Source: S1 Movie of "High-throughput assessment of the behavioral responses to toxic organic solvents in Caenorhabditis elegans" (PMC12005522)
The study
The author soaks young adult C. elegans in buffer with or without organic solvents, moves them to an agar plate, films them for about 1 min under a stereomicroscope and measures their movement and posture with WormLab tracking software.

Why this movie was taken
It shows the tracking method on worms soaked for 1 h in buffer without solvent (untreated control). The strain is not stated in the caption; probably wild type (N2). About 50 worms in a droplet were put on the plate and excess liquid removed. Single bright-field panel, no fluorescence. Green overlays are drawn by the software on tracked worms; the centre point of each worm is tracked. Numbers appear to be track labels; the small yellow square at one end of each tracked worm is not explained. Some worms carry no overlay. Recorded at 30 frames per second; analysed sequences are 50 s long, but the file's exact time span is not stated. No clock or scale bar; adults are about 1 mm long.

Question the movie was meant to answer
How do worms soaked in solvent-free buffer behave on the agar plate, and how does the software follow them over time?

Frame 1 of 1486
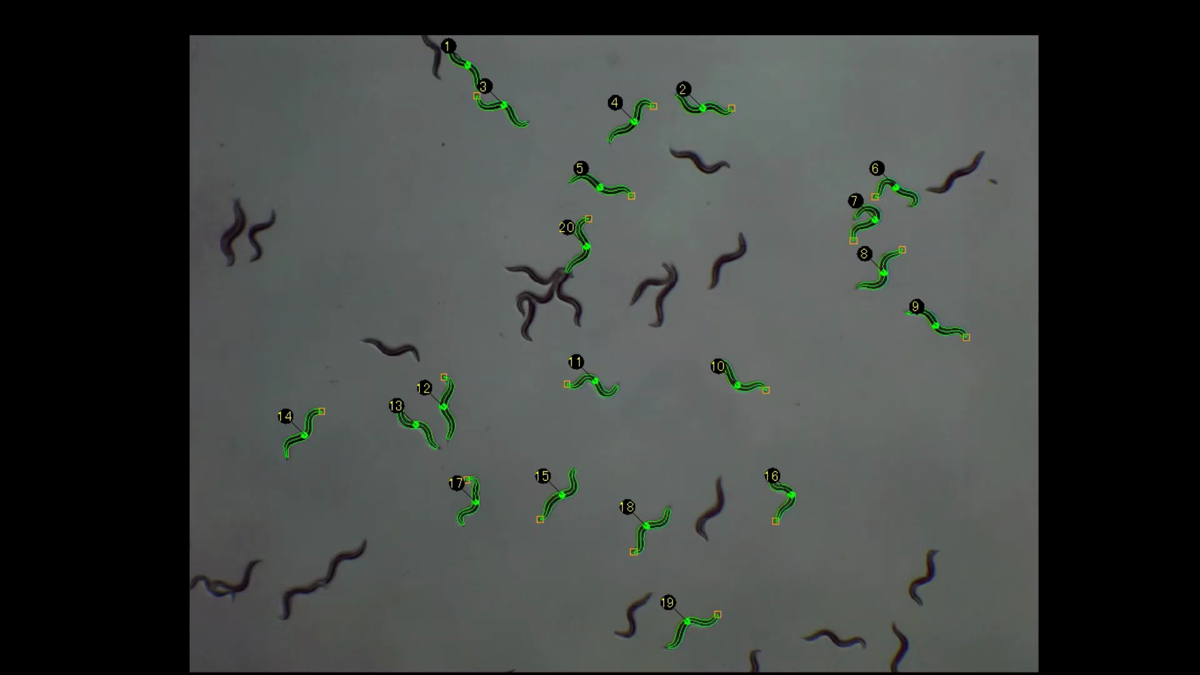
Each young adult C. elegans crawls on its side by passing dorsoventral bends along its body. In other work, cholinergic motor neurons contract the muscle on one side while GABAergic neurons relax the opposite side, and stretch feedback carries the bend from one segment to the next. Muscle pulls against a pressurised body and elastic cuticle, and the agar's thin water film grips the worm sideways, so bends become thrust. Command interneurons choose between forward runs, reversals and turns. Organic solvents could disturb neurons, muscle or membranes, so these worms, soaked for 1 h in buffer alone, give the baseline for movement and posture.

At the start, the worms hold active-looking postures: nearly all carry the shallow S of about one body wave expected of crawling, and none lies rod-straight or tightly coiled. Worms 6 and 7 are bent more deeply, possibly in turns. Bodies point in all directions, with no shared heading. Several worms touch, including a knot near the centre, probably left over from the shared droplet. The software follows 20 worms by their midpoints; it skips most touching animals, whose outlines merge, but also some isolated ones. One frame gives posture only, so speed and direction remain unknown.

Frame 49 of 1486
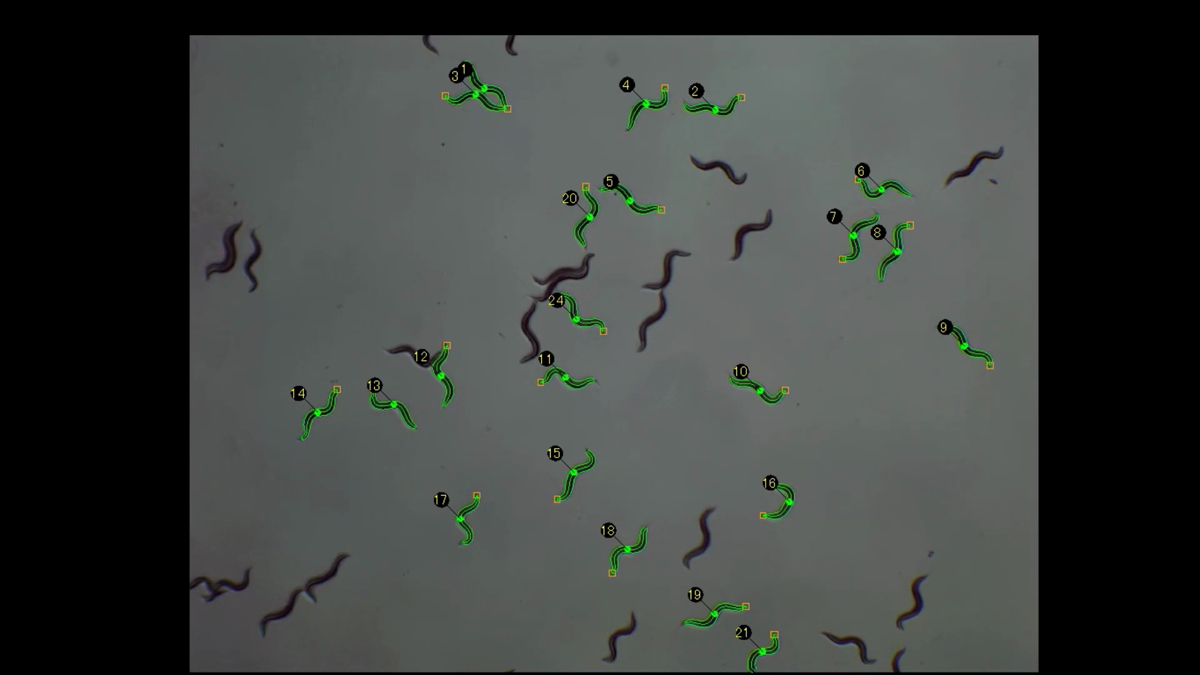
The untreated worms are crawling actively, so an hour in buffer left their locomotor circuit and muscle working. If the 30 frames per second recording rate holds, about 1.6 s has passed, and worms such as 5, 9, 11 and 20 have advanced roughly a third to half a body length. Their bodies keep the S shape while the bends shift along them. This is a crawling gait; in other work, swimming worms flex in C shapes at about 2 Hz.

The marked end leads in most worms, so it is probably the head. Worms 15 and 17 travel with that end behind, meaning either reversal or a head-tail misassignment. Worm 7's hook has opened into an S as it moves off, supporting the earlier idea of a turn, while worm 16 curls into a C and barely advances.

Worms 1 and 3 slide past each other, and the central knot loosens as its members crawl out; one, now separate, is tracked as 24. Contact therefore does not immobilise them.

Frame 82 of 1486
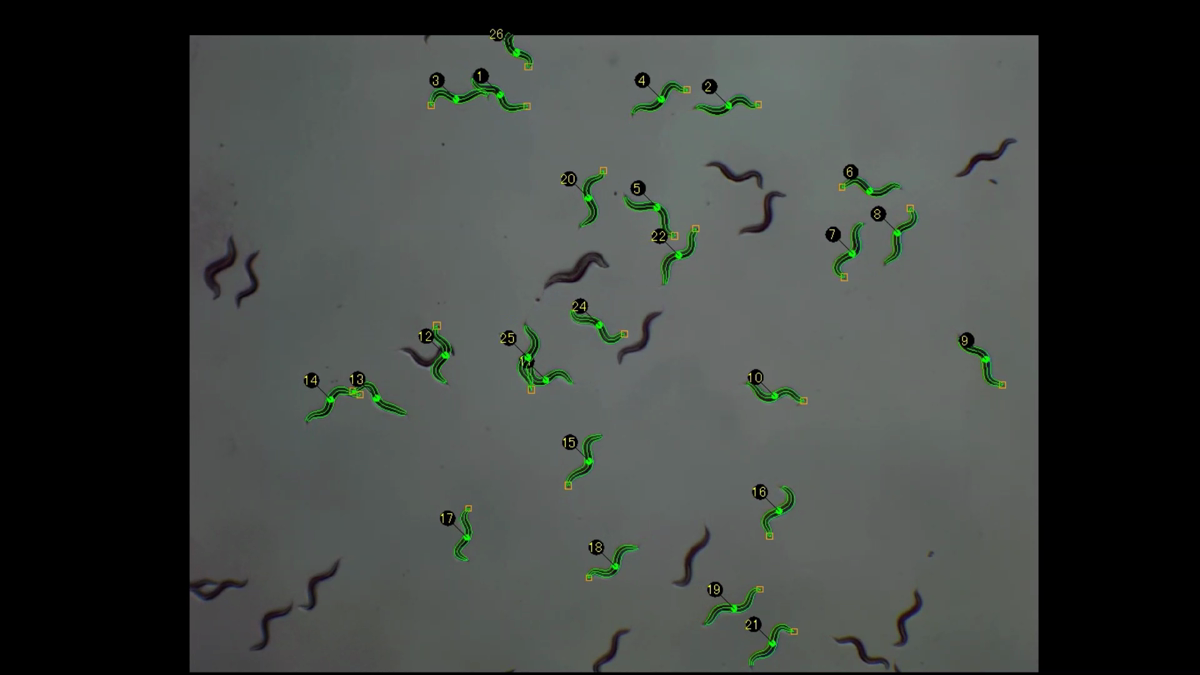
The worms are mostly in sustained forward runs, with the body following the path the head lays down. Over about 1.1 s, many midpoints advance a quarter to a third of a body length with the marked end leading, roughly 0.2–0.3 mm/s for 1 mm adults. In other work, well-fed worms taken off food crawl at about this speed, so the pattern generator and muscle look unimpaired. Worm 16 opens its C into an S and moves off, suggesting a completed turn, while worm 5's front end bends sharply, probably steering. Worms 15 and 17 still travel marked end last, so reversal and mislabelling remain possible.

Encounters are brief so far: worms 1 and 3 draw apart, 13 and 14 meet end to end, and 25 leaves the loosened knot and crosses 11. The thick pair beside the knot stays together. Worms 22 and 25 gain tracks once they separate from neighbours, and 26 as it enters the field, so new numbers do not mean newly active worms.

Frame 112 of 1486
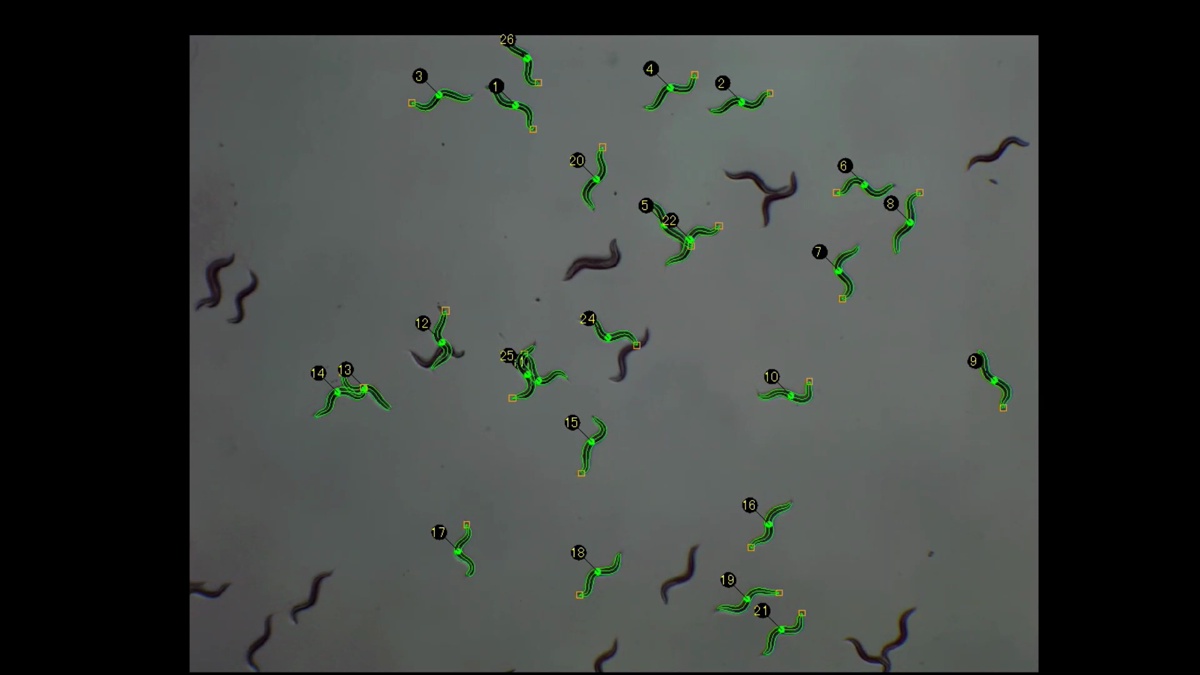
The worms mostly stay in forward runs through collisions. In about 1 s many midpoints advance another quarter body length. Worm 7 shows how: the bend that was near its leading end is now at midbody on nearly the same patch of agar, with an opposite bend formed ahead. The body is threading through its own wave with little slip, as expected from good sideways grip.

Worm 5 runs its head into the side of 22, worm 24 meets an untracked neighbour, and 13 and 14 slide across each other, yet none visibly backs away. In other work, nose touch excites sensory neurons such as ASH and can trigger reversal; these soft, yielding contacts may be too weak, or a response may come later. The thick pair travels together with matching bends, probably held by capillary force in the water film.

Worms 15 and 17 keep travelling marked end last, and 15's leading end is strongly bent, which makes head-tail misassignment more likely than prolonged reversal.

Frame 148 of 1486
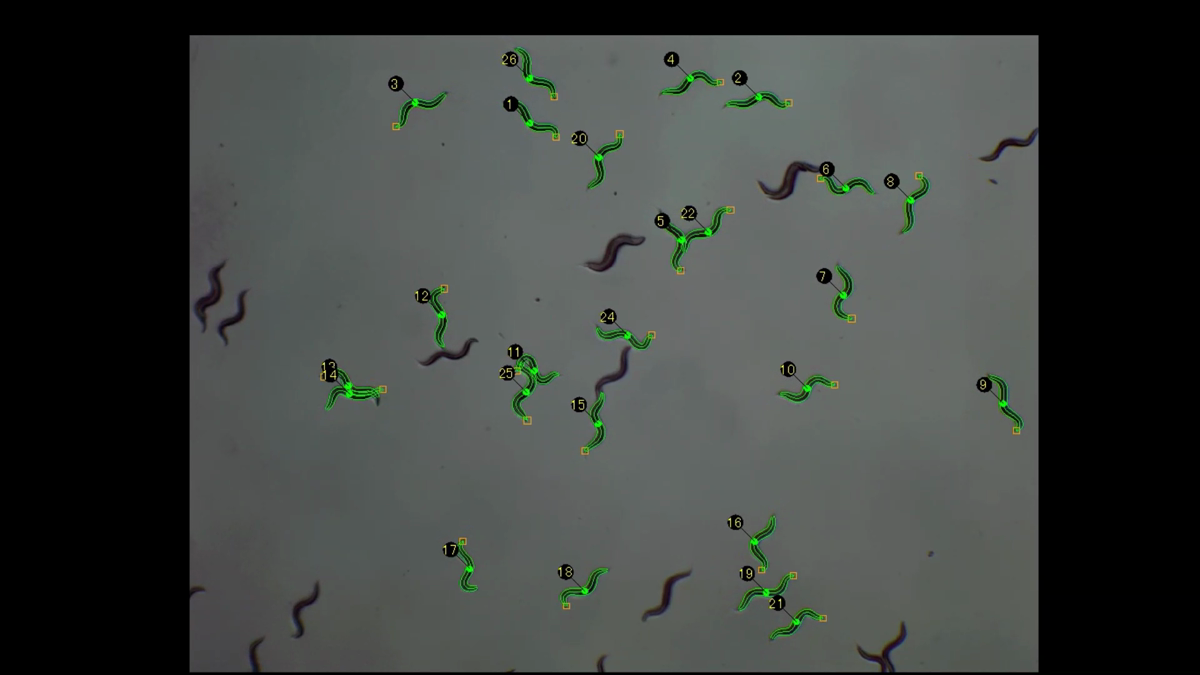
The untreated worms keep a steady crawling rhythm. In about 1.2 s, worms 2, 4, 10 and 16 swing the head bend from one side to the other as their midpoints advance roughly a quarter to a third of a body length. That is slightly more than half a cycle, or near 0.5 Hz, typical of crawling in other work and well below swimming. Head muscle contracts on alternating sides, and each bend then passes tailward.

The contacts noted earlier still bring no visible reversal. Worm 5 pushes its head past 22's rear body and keeps advancing, while 24 bends its head away from its neighbour and continues forward. Two untracked worms, crossed in a Y, draw together into one thick S; following the same path probably aligned them, with capillary force helping. Worm 11 is the exception: its front hooks back beside 25 while its midpoint barely advances, perhaps a sharp turn, though the overlap makes its outline less certain.

Worms 15 and 17 still travel marked end last, further favouring misassignment.

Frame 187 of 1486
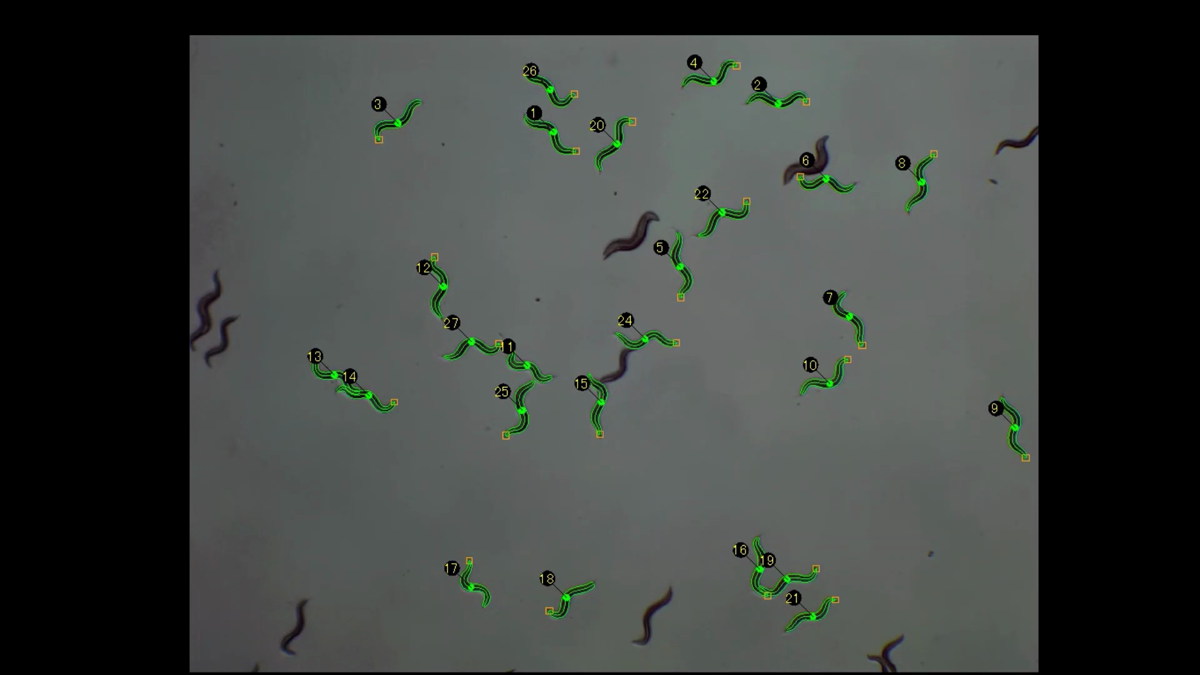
The worms' forward drive persists through body contacts. Over about 1.3 s, many midpoints advance roughly a third of a body length, as before. Worms 5 and 22 finish crossing and leave on their own headings, 13 and 14 slide almost past each other, and 16 pushes its head past 19's rear, all without visible reversal. Soft side-on contact probably stays below the threshold for escape, though these animals could also have adapted to repeated touch.

Worm 11's front swings out of its hook into a shallow S as its midpoint creeps head-first, so that hook was probably a deep head bend rather than the sharp turn I suggested. It now meets 27 almost head to head, a stronger test of nose touch. Worm 27 is the formerly untracked neighbour of 12, tracked once they part.

Worm 6 runs its head against the thick S formed by the two worms that had crossed in a Y, a different pair from the one that left the central knot. Their front end bends away; this could be avoidance or an ordinary head swing. Worms 15 and 17 still advance marked end last.

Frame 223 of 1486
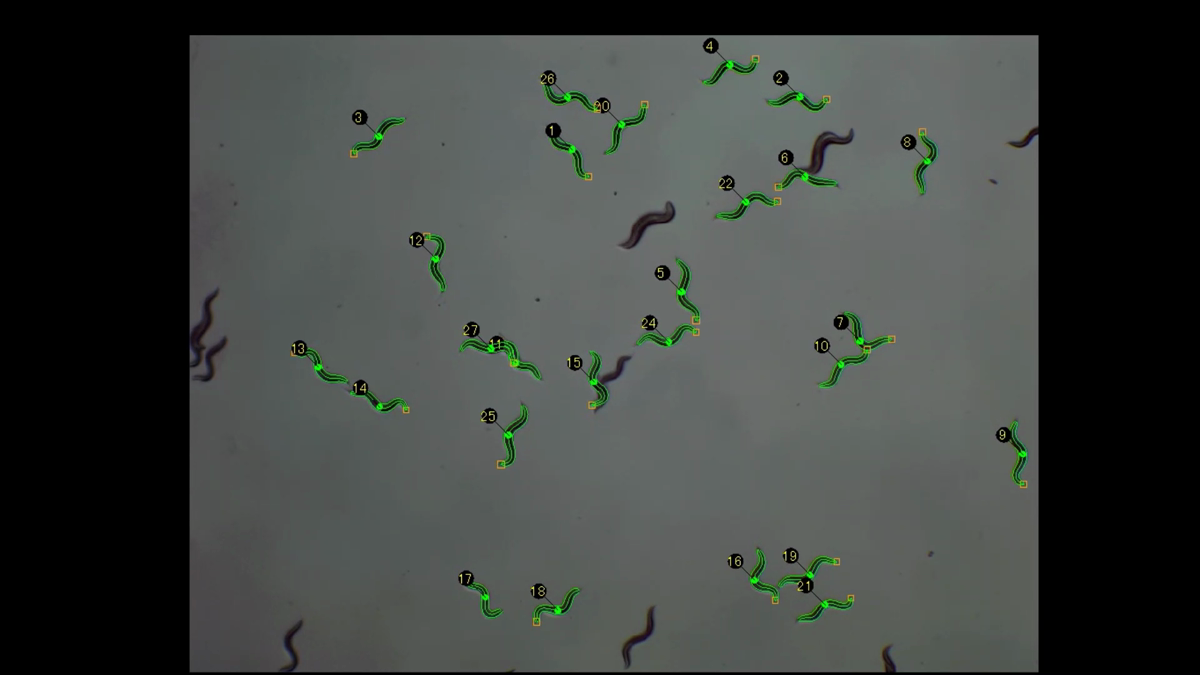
The worms sustain forward drive even through a head-on meeting. Worms 27 and 11 slide their fronts alongside each other instead of backing off: 27 advances about a quarter body length in roughly 1.2 s, 11 rather less. The forward motor circuit probably stays dominant because the soft, sliding contact deflects the head without strong nose-touch input, though reduced responsiveness after repeated contact remains possible.

Worm 6 passes its head and forebody past the rear of the pair it met, the former Y, which crawls on ahead, so that pair's earlier bend was more likely ordinary steering than avoidance. Worms 13 and 14 draw nearly clear, tail to tail. Worm 10 noses into the middle of 7, whose front swings sharply sideways; a steering bend or a touch response would both fit. The heads of 5 and 24, and of 6 and 22, now almost meet, giving fresh tests.

Worm 17 keeps its direction while its end marker disappears, consistent with uncertain head assignment; 15 still travels marked end last.

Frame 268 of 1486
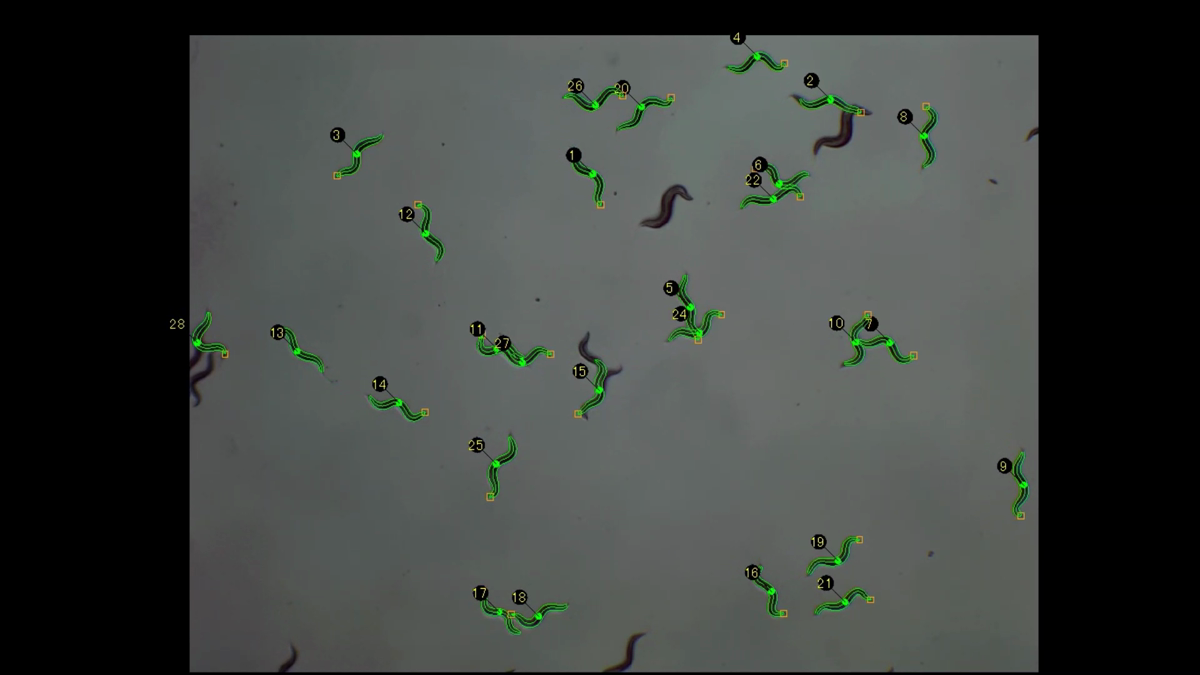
The forward circuit holds through fuller head-on tests: over about 1.5 s, worms 6 and 22, and probably 11 and 27, slide past each other while continuing forward. A reversal would send bends from tail to head and drive the midpoint backward; neither is evident in these encounters. Reversal command neurons such as AVA are therefore probably not taking over, perhaps because a yielding neighbour deflects the nose without pressing it hard.

Worm 10 passes its head across 7's rear while 7 runs on, so 7's earlier sideways swing was probably steering. Worm 5 pushes its head across 24 but covers only about a quarter body length, whereas 24 covers nearly half; mechanical obstruction or brief slowing could explain this.

Worm 15 crawls steadily through a crossing with an untracked worm, but label 15 jumps onto that other animal at about 8.7 s, so the label's change of direction is a swap and not a reversal. Worms 13 and 14 have parted, 18 has just met 17, and 28 gains a track at the field's edge.

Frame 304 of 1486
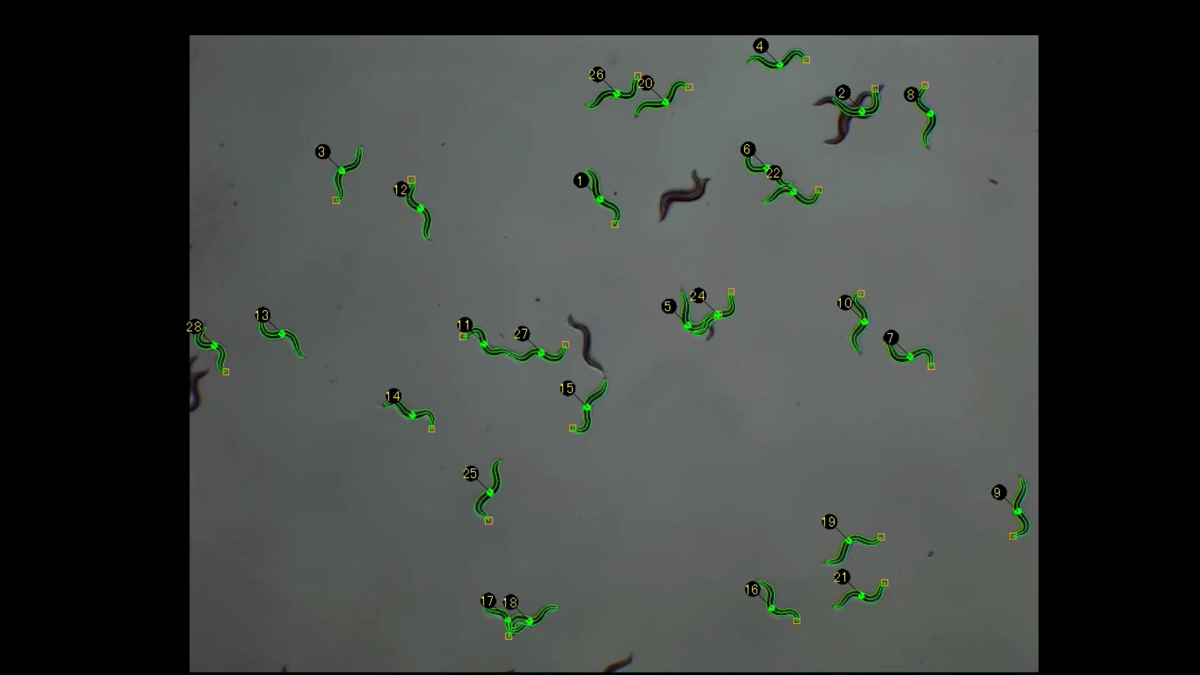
The untreated worms complete more body-to-body passes without backing up, supporting a forward circuit that gentle contact does not easily interrupt. Over about 1.2 s, worms 6 and 22, then 11 and 27, slide to nearly tail to tail while 10 and 7 part fully. Many midpoints again advance about a third of a body length, so speed is holding. Worms 17 and 18 gain less ground as they cross, which could be mechanical hindrance or poorly fitted outlines.

The thick pair from the central knot now forks into two tips at the front: each head is probably swinging under its own motor rhythm, strongly enough to begin overcoming the water film's capillary hold.

Overlap limits what tracking can say. The original worm 15 leaves untracked on its old heading, while label 15 rides away on the animal it crossed, now with the marked end leading. Worms 2 and 5 have outlines that seem to jump partly onto the neighbour they cross, leaving body ends untraced, so their midpoint shifts are unreliable.

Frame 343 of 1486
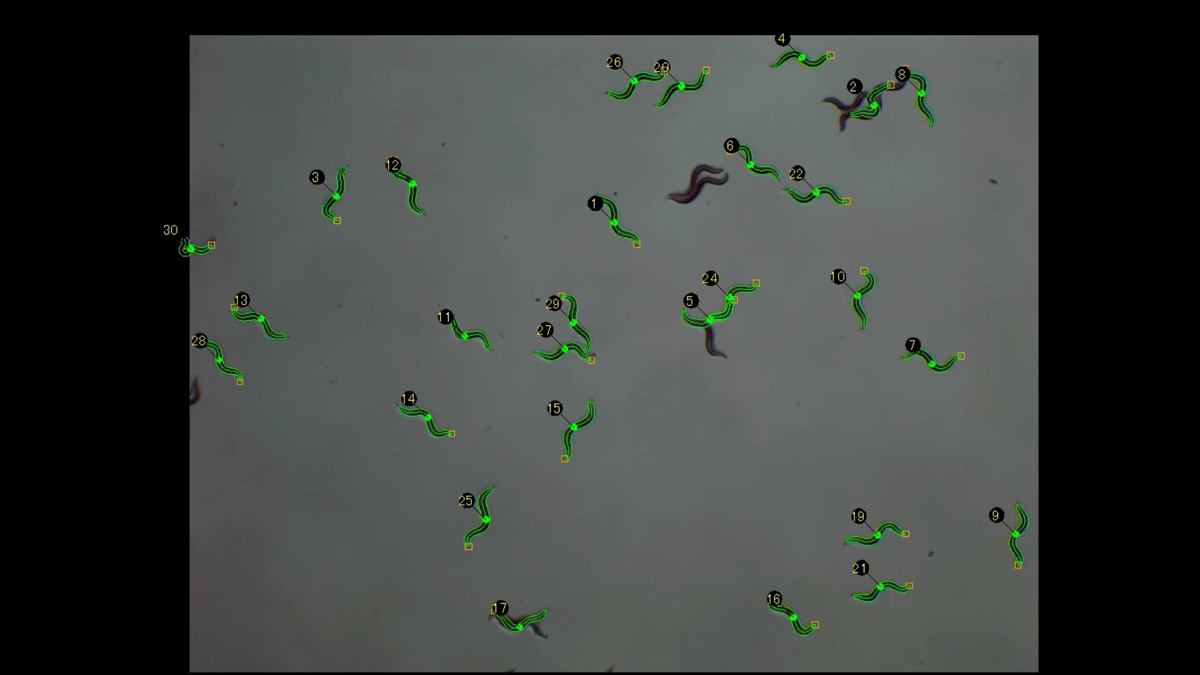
The untreated worms hold their forward runs at a steady pace. Over about 1.3 s, worms 1, 11, 12, 20, 22 and 27 again advance roughly a third of a body length, so the motor rhythm shows no early fatigue. Worms 6 and 22 separate cleanly, as do 11 and 27, completing both head-on encounters without visible reversal. Worm 27 now noses against the rear of 29, which is the original worm 15 retracked and still crawling the way it always has.

The thick pair crawls on, with its fronts forked further apart but its rears still joined. Both heads curve the same way, so their rhythms stay similar; slightly different steering may be peeling them apart against the water film's hold.

An untracked forebody emerges beneath 24 while labels 5 and 24 divide what looks like one animal. It is probably the original worm 5, continuing through the crossing, so its earlier slowing may partly reflect mistracking. Worm 17's head likewise pushes out on the far side of 18, but label 17 has shifted onto 18's body and label 18 vanishes; neither worm has stopped.

